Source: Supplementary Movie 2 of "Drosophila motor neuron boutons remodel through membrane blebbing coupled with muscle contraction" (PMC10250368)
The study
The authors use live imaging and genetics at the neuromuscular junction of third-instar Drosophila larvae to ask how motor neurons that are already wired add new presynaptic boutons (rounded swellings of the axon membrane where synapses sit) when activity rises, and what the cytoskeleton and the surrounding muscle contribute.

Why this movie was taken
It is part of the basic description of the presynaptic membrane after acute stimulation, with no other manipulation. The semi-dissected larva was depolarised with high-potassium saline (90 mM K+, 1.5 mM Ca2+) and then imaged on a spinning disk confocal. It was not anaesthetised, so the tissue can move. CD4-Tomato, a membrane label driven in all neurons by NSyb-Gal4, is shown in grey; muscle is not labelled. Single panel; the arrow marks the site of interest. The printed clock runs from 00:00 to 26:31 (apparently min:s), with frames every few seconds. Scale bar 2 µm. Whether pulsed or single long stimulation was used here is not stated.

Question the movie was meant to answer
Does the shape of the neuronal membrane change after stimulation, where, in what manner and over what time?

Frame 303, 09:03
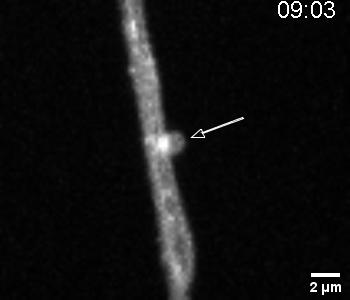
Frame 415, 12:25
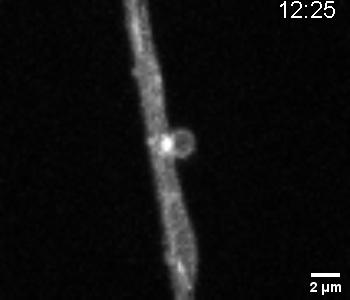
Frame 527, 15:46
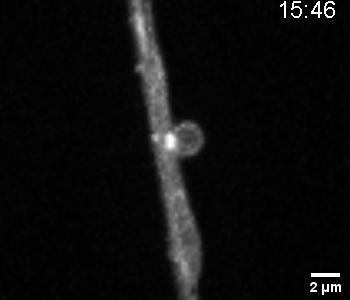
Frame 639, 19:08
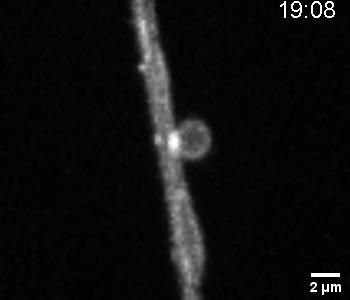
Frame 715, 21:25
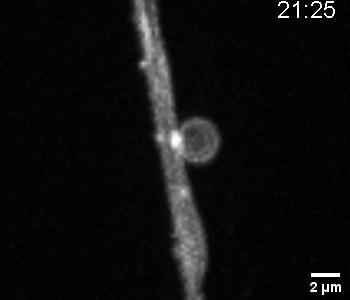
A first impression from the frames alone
Bud inflow rises with bud surface, which fits entry across the bud's own membrane better than flow through a fixed neck. The notes measure the bud at about 1.6 µm (09:03), 2.15 (12:25), 2.5 (15:46), 2.8 (19:08), 3.2 (21:25), 3.4 (23:13) and 3.7 by 3.9 µm (26:31). Diameter growth falls from about 0.2 to 0.1-0.15 µm per minute, then stays roughly steady while spherical volume gain rises from under 1 to about 2 µm³ per minute. With constant flow through a fixed opening, diameter growth should fall as one over diameter squared, about fivefold over this range. It does not fall that far. A nearly constant radial rate, about 0.06 µm per minute, is what a constant flux per unit membrane area would give. High potassium with a permeant anion is known to cause KCl and water uptake in some cells, so the bud may swell partly by itself. A widening neck or rising axon pressure would also fit. The pace is far slower than typical blebs.

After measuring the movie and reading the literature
Bud fills slowly, then about twice as fast
In one filmed swelling on a fly motor nerve, the estimated volume rose at a fairly steady rate for about nine minutes and then roughly twice as fast, a pattern that does not fit fluid entering in proportion to the swelling's own surface; the route of entry was not tested.

This concerns one bud (1 of 1), and the decisive tests, z-stack volumes and a cytosolic dye, cannot be run on these files. The route of fluid entry is therefore untested.

After stimulation the bud grows from about 1.7 to 3.7 µm across in 17 minutes. The first reader saw volume gain rise with size and inferred entry across the bud's own membrane. I tracked the rim in 272 of 292 frames. The rise is real: over the whole record radius grows near-linearly (exponent 0.04, where 0 means entry proportional to surface and -2 constant inflow), and one constant inflow fits badly.

The average hides two regimes. From 9 to 18 minutes the bud gains about 0.9 µm³ per minute although its surface more than doubles; inflow then rises to about 2 µm³ per minute. Within each regime the exponent is near -2. Two inflow rates fit close to frame noise; the surface model leaves patterned residuals, even with a break of its own. Simulated stepped inflow, measured the same way, gives -2 within epochs and about 0 overall, while simulated surface-proportional growth gives about 0 throughout. The reader's argument can thus arise from averaging.

Several measurements limit this. Without the first minute, or with a second edge measure, exponents range from -1.3 to -3.9: far from 0, but not a clean constant flow. Inflow falls after 24 minutes, and the rise takes perhaps three minutes. Shaft width is smallest at 17-21 minutes, coinciding with the break. Rim sharpness is steady, but how small a focus slip it would reveal was not tested. A surface flux varying in time remains possible.

Rim brightness relative to the shaft holds while area grows about fivefold, so membrane is supplied; this does not locate water entry. Imaging was in normal 5 mM potassium saline after an osmolarity-adjusted stimulus, which removes the high-potassium premise. Of three apparently separate spheres none swelled steadily, though one grew 7% before shrinking.

I favour supply through the neck with a changing drive or resistance, as inference. Zebrafish germ-cell blebs fill by redistributing cytoplasm; local osmotic drive is reported elsewhere. The source shows this bud in Fig. 1b and already proposes pressure-driven flow, with no growth curve that I found. What is left as new is one volume curve with a change of rate, which needs more buds.

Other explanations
1. Constant water flux per unit bud membrane (the reader's). For: whole-record p near 0. Against: within-epoch p far from 0, autocorrelated residuals, one-break flux still worse, normal-K+ bath. 0.15, including a time-varying flux.
2. Fixed neck and drive with Laplace back-pressure (2T/R) that falls as the bud grows: inflow rises with no new opening, a case the reader left out. Fit 37.6 nm, better than constant flow (66) but worse than flux (32). The upward creep when 9-10 min is dropped would suit it. 0.1 alone; may contribute.
3. Smoothly widening neck or slowly rising drive. A linear ramp fits worse than a step (29.8 against 19.4 nm), but a smooth rise over about 3 min is compatible. Counted inside the favoured family.
4. Focus or shape drift making the break. Against: constant edge width, both edge measures break near 18.0 min, radius bias constant with size in simulation. For: shaft width minimum at 17-21 min; edge-width sensitivity untested; slice or projection unknown. 0.15.
5. Local osmotic drive inside the bud, as in PMC13083957. Untested; may contribute.

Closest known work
Nearest opened: PMC10250368 (source): same bud, pressure-driven bleb model, no growth curve. PMC6391022 (passages): zebrafish germ-cell blebs inflate by cytoplasmic inflow with unchanged total cell volume; the same question, tested directly in 3D in another cell, and it also reports the opposing aquaporin view.
PMC13083957 (passages): CaMKII complexes generate osmotic force and water influx in blebs; nearest support for the reader's idea, but not from high K+.
PMC9944300 (passages): inverse-bleb model with Laplace pressure; related theory.
Seen in search only, not opened: PMC3616121, PMC12699424, PMC6709223. Piccioli and Littleton 2014 is cited by the source as earlier bouton-budding work; not found, not read.
Left as new: a volume curve for one slow neuronal bleb with a change of rate near 18 min.

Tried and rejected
Rim fits that failed on starting position or limits, replaced in a check. Shaft narrowing as the volume source: 1.60 to 1.545 and back to 1.61 µm, too small and focus-sensitive. Growth curves in Movies 1, 4, 5, 6: not comparable. Laplace, ramp and broken-flux models fitted worse than the stepped inflow. Rim-peak radius not used because the fit falls inside the visible rim. Withdrawn from the first draft: that the second epoch is flat, and that the switch takes 1-2 minutes.

